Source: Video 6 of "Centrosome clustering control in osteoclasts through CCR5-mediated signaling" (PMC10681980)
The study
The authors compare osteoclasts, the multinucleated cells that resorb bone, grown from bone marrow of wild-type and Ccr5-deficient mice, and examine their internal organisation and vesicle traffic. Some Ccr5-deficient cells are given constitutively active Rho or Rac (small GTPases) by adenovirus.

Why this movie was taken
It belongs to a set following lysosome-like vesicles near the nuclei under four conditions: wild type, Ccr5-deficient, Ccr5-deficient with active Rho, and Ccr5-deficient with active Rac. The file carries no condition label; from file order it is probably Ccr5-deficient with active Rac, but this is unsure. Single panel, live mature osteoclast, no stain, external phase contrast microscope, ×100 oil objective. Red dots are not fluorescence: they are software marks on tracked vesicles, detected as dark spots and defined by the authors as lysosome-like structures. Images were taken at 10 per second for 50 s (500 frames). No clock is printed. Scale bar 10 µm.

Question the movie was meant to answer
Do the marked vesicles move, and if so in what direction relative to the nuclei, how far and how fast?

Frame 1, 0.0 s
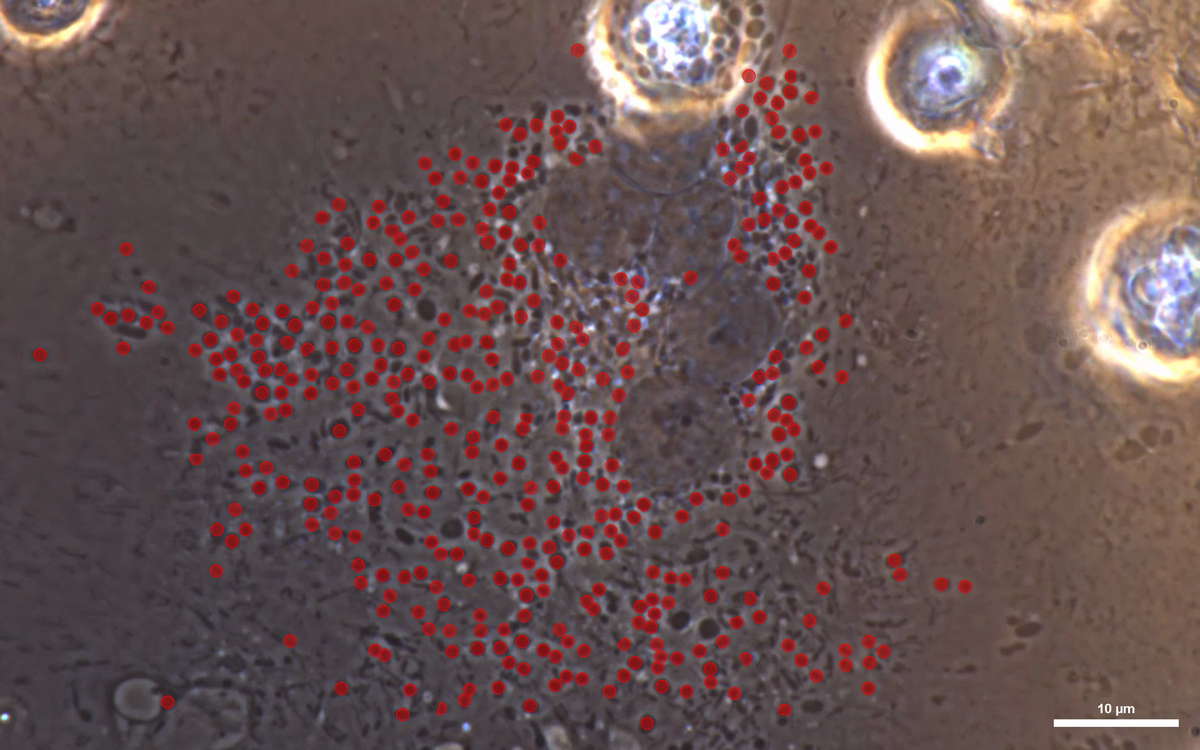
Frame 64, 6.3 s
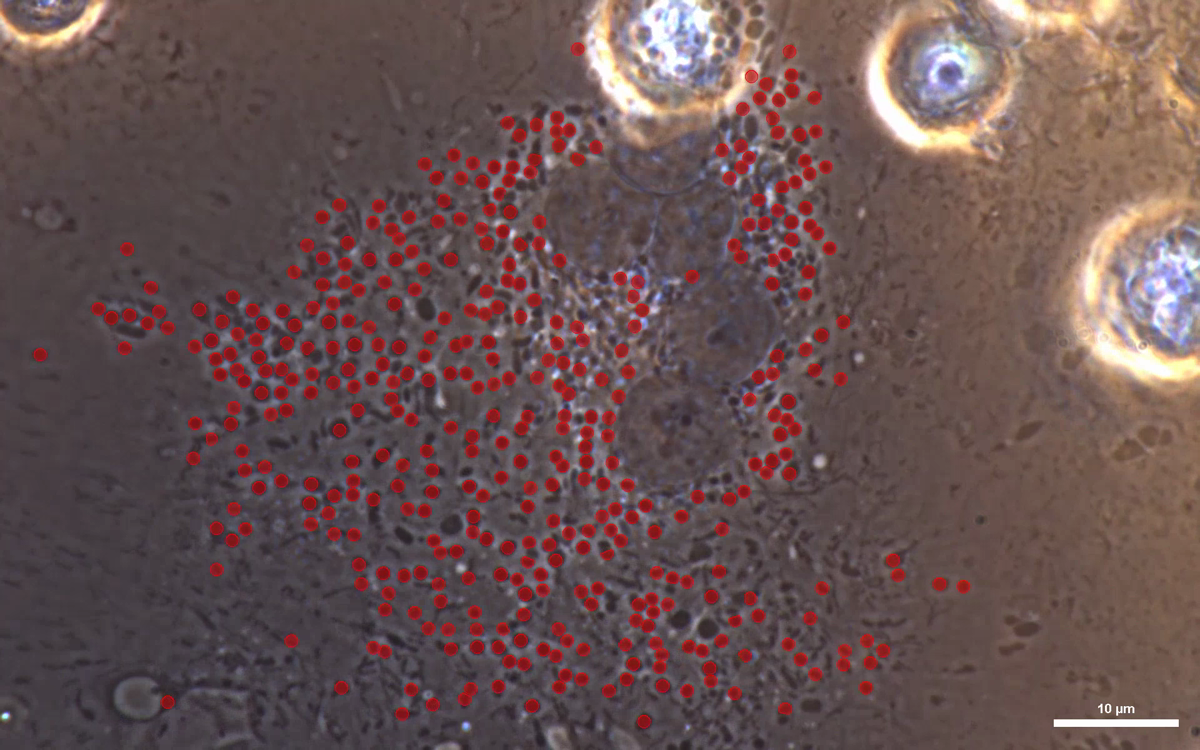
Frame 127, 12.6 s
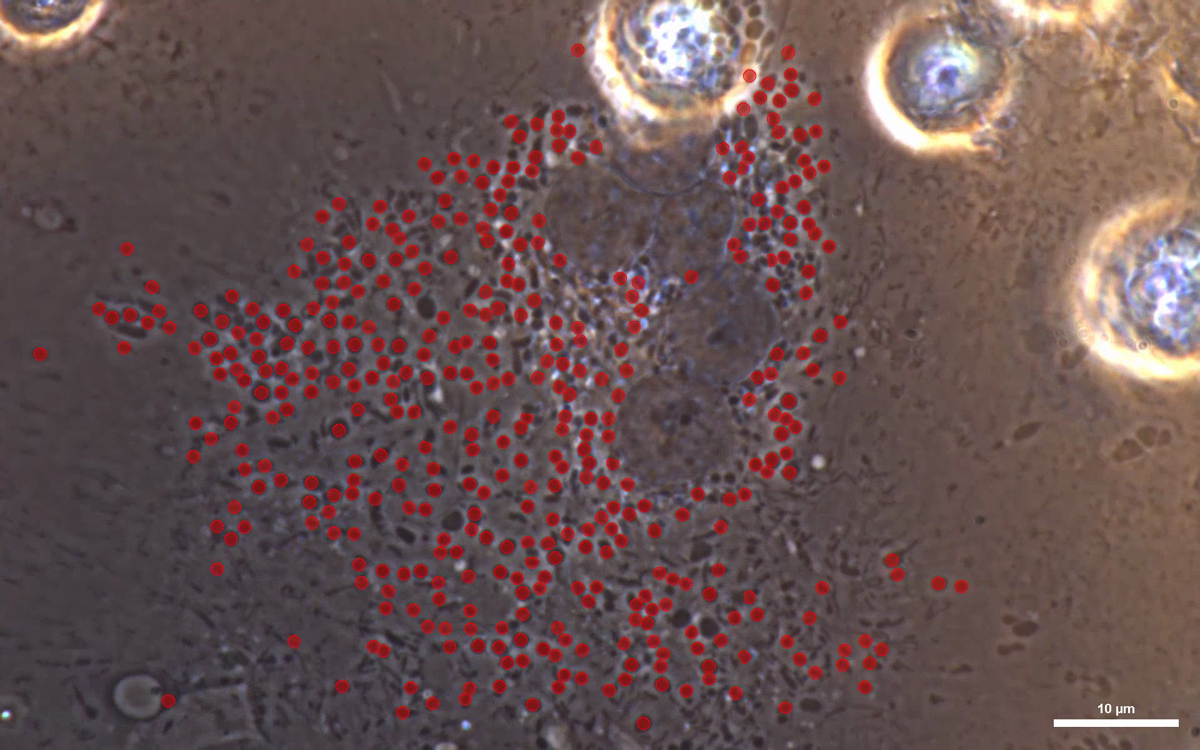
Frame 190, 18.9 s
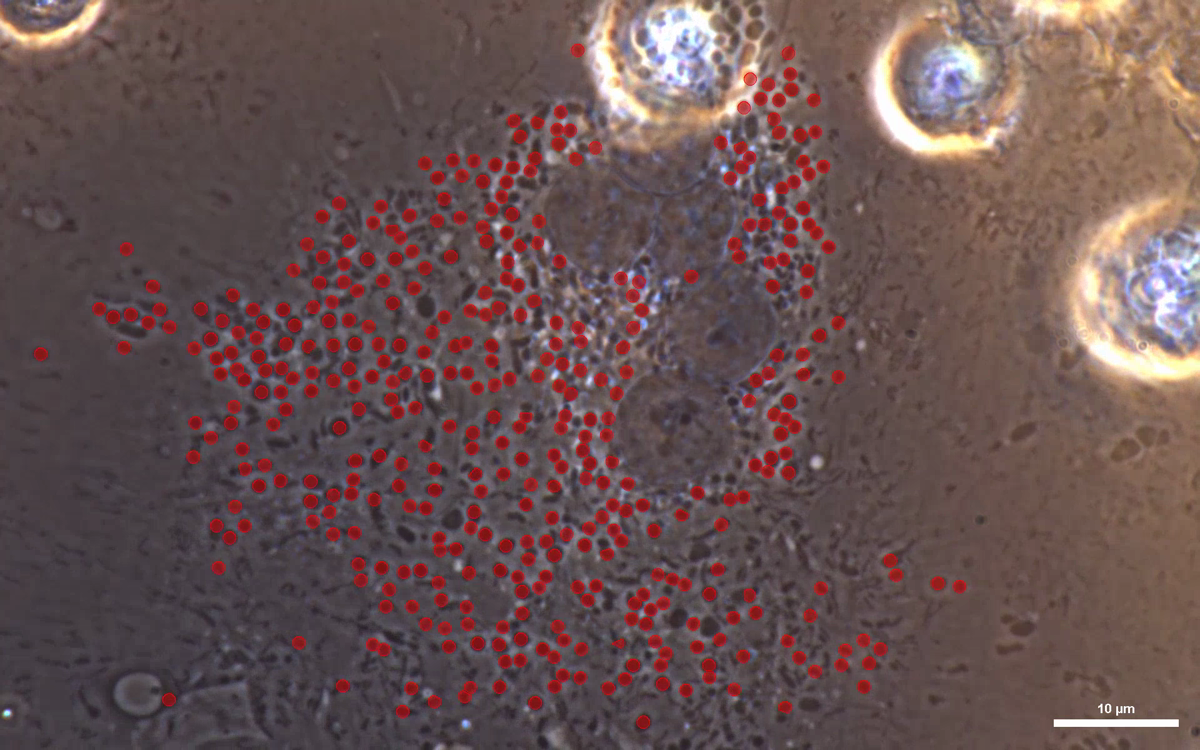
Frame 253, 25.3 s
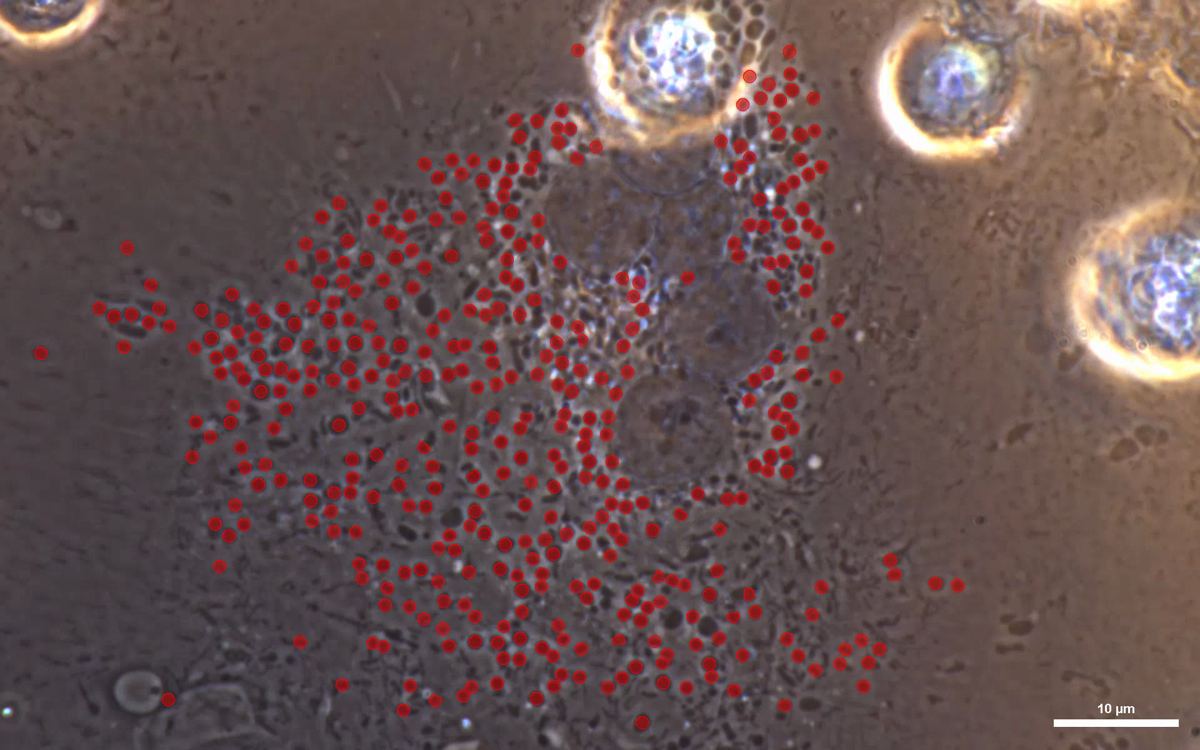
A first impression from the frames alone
Uneven, steady inward creep of the thin cytoplasm with all its organelles. Seen: marked vesicles, unmarked rods and phase-bright particles share an inward creep of about 0.5-1 µm in 50 s, while the nuclei move at most about 0.4 µm and the upper side of the broad field hardly moves. The summary measured about 1.4% loss of area in 30 s, against 0.4% or less either way in the companion cells. Inference: one-sided actomyosin retraction or retrograde flow, which could be mistaken for slow minus-end transport of outlying vesicles. A link to active Rac is only possible.

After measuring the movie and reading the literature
Cytoplasm creeps inward, carrying the tracked vesicles
In one bone-resorbing cell, which the paper's own figure labels normal (wild type), the thin cytoplasm slides about 0.6-1 µm toward the nuclei in 50 seconds, and this shared movement matches about four-fifths of the small average inward drift of the vesicles tracked as lysosomes, although not the path of each vesicle.

Net inward convergence is seen in 1 of 4 cells filmed. Its cause is untested, and tracking of rods alone, more cells, glass-fixed beads and an actin or myosin test could not be run here.

The field lies inside one very large osteoclast. With red marks masked, its thin cytoplasm closes on the nuclei steadily for 50 s, losing 2.4% of projected area. The bottom-left travels 0.98 µm and the right lamella 0.74 µm; the nuclei move 0.16-0.37 µm and the top-left margin 0.15 µm. Dot-free texture gives -2.85%. The first reader's observation holds, except that the upper broad field does move, by 0.31 µm.

Optics are an unlikely cause. A focus or magnification change would shrink everything evenly; instead the right lamella slides almost as a plate and compression gathers beside the nuclei (-4.9% against +0.5%). The matcher recovers a synthetic 1% shrink. Focus does drift, so a small contribution remains possible. Companion cells show drift, shear or stretch without net loss: +0.13, +0.58 and -0.02% at 30 s, against -1.42%.

File order suggested active Rac, but Fig. 5E shows this field as wild type, with KO and Rac-CA panels matching other files. The Rac link falls. This is the example behind the statement that wild-type vesicles move mostly toward the nucleus. The paper measures first-to-last positions; I found no mention of correcting for cytoplasmic movement.

In this cell, 346 marks close on the nuclei by 0.172 µm on average and nearby texture by 0.139 µm, leaving 0.033±0.019; the share closing falls from 70% to 50%. Flow thus matches about four-fifths of the mean. It does not explain individual vesicles: only 28% of their variance. An earlier one-centre analysis left an inward residual near the nuclei of about 2 SEM, and small inward residuals occur in all 4 movies, largest in Rac-CA (0.045±0.013 µm at 30 s). Some directed transport may therefore be real. Residuals in the one WT and one KO cell are alike (0.023 and 0.019 µm). Path length and velocity, the paper's other measures, are not tested.

Actomyosin contraction or centripetal flow is the likeliest driver (about 60%, inferred); a motor-pulled network or retraction of a stressed cell remains possible. Retrograde actin flow is known in osteoclast fusion zones (PMC5550915) and organelle co-movement in egg extract (PMC7759381). What is left as new is one osteoclast with broad cytoplasmic convergence carrying organelles, not found in my searches. Any effect of CCR5 is only a lead.

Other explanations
1. Magnification or focus drift as main cause, 4%. Predicts even shrinkage; seen +0.5 to -4.9% locally and an x displacement running from -3.3 to -9.6 px between x=760 and 920. Focus does drift, so a small part is not excluded.

2. Stage drift: cannot make right, bottom and left move in different directions. It can alter which part looks still.

3. Codec or mark artefact, 2%: dot-free points and synthetic test against.

4. Directed vesicle transport toward nuclei, the paper's reading. As the main source of mean inward drift in this cell, 20%. A small real bias is quite possible: the residual is positive in all 4 movies, at 30 s WT 0.023±0.016, KO 0.019±0.014, Rho-CA 0.020±0.012, Rac-CA 0.045±0.013 µm. The Rac-CA one is over 3 SEM, though neighbours are not independent and nuclei were hand-placed. These residuals show no WT-KO difference, with one cell each.

5. Motors pulling a linked network of all organelles, 15%; untested.

6. Early retraction or stress of this cell, 20%; compatible with convergence, not testable in 50 s.

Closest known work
Nearest opened: PMC5550915 (passages read). Retrograde actin flow in osteoclasts, mean 3.3 µm/min, in the zipper-like fusion structure but not in podosome belt, ring or cluster. Same: inward flow in osteoclasts. Differs: actin label, local structure, no organelles. Left as new: one unlabelled osteoclast whose broad cytoplasm, with organelles, converges at about 0.7-1.2 µm/min, and its overlap with published vesicle tracking.

PMC7759381 (passages read): microtubules, ER, mitochondria, acidic organelles and F-actin co-move in frog egg extract, as a deforming gel. Same principle; different system and direction.

PMC10681980 (source; passages, Figs 4 and 5): same cell, reports vesicle motion, not shared flow.

Abstracts only, not opened: PMC5688094 (advection versus diffusion of vesicles, fly oocyte); PMC5062568 (podosome-cluster flow); PMC4131108 (myosin-Va and actin in organelle transport).

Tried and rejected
One-step matching of frames 2 and 500 left many failed patches; replaced by chained tracking. A one-centre vesicle comparison gave means of 3.55 px for vesicles and 2.90 for texture beyond 200 px (about 82%), but explained 40% of radial variance and left 0.57±0.27 px at 150-300 px; redone per nucleus in a check after a check returned nothing. Rejected: even magnification change, stage drift as cause of convergence, frame-250 step, marks driving the match, active Rac.

In the Rac-CA movie marks moved away from hand-placed nuclei (-0.186 µm, texture -0.249), opposite to the paper's wording; one cell, not pressed.

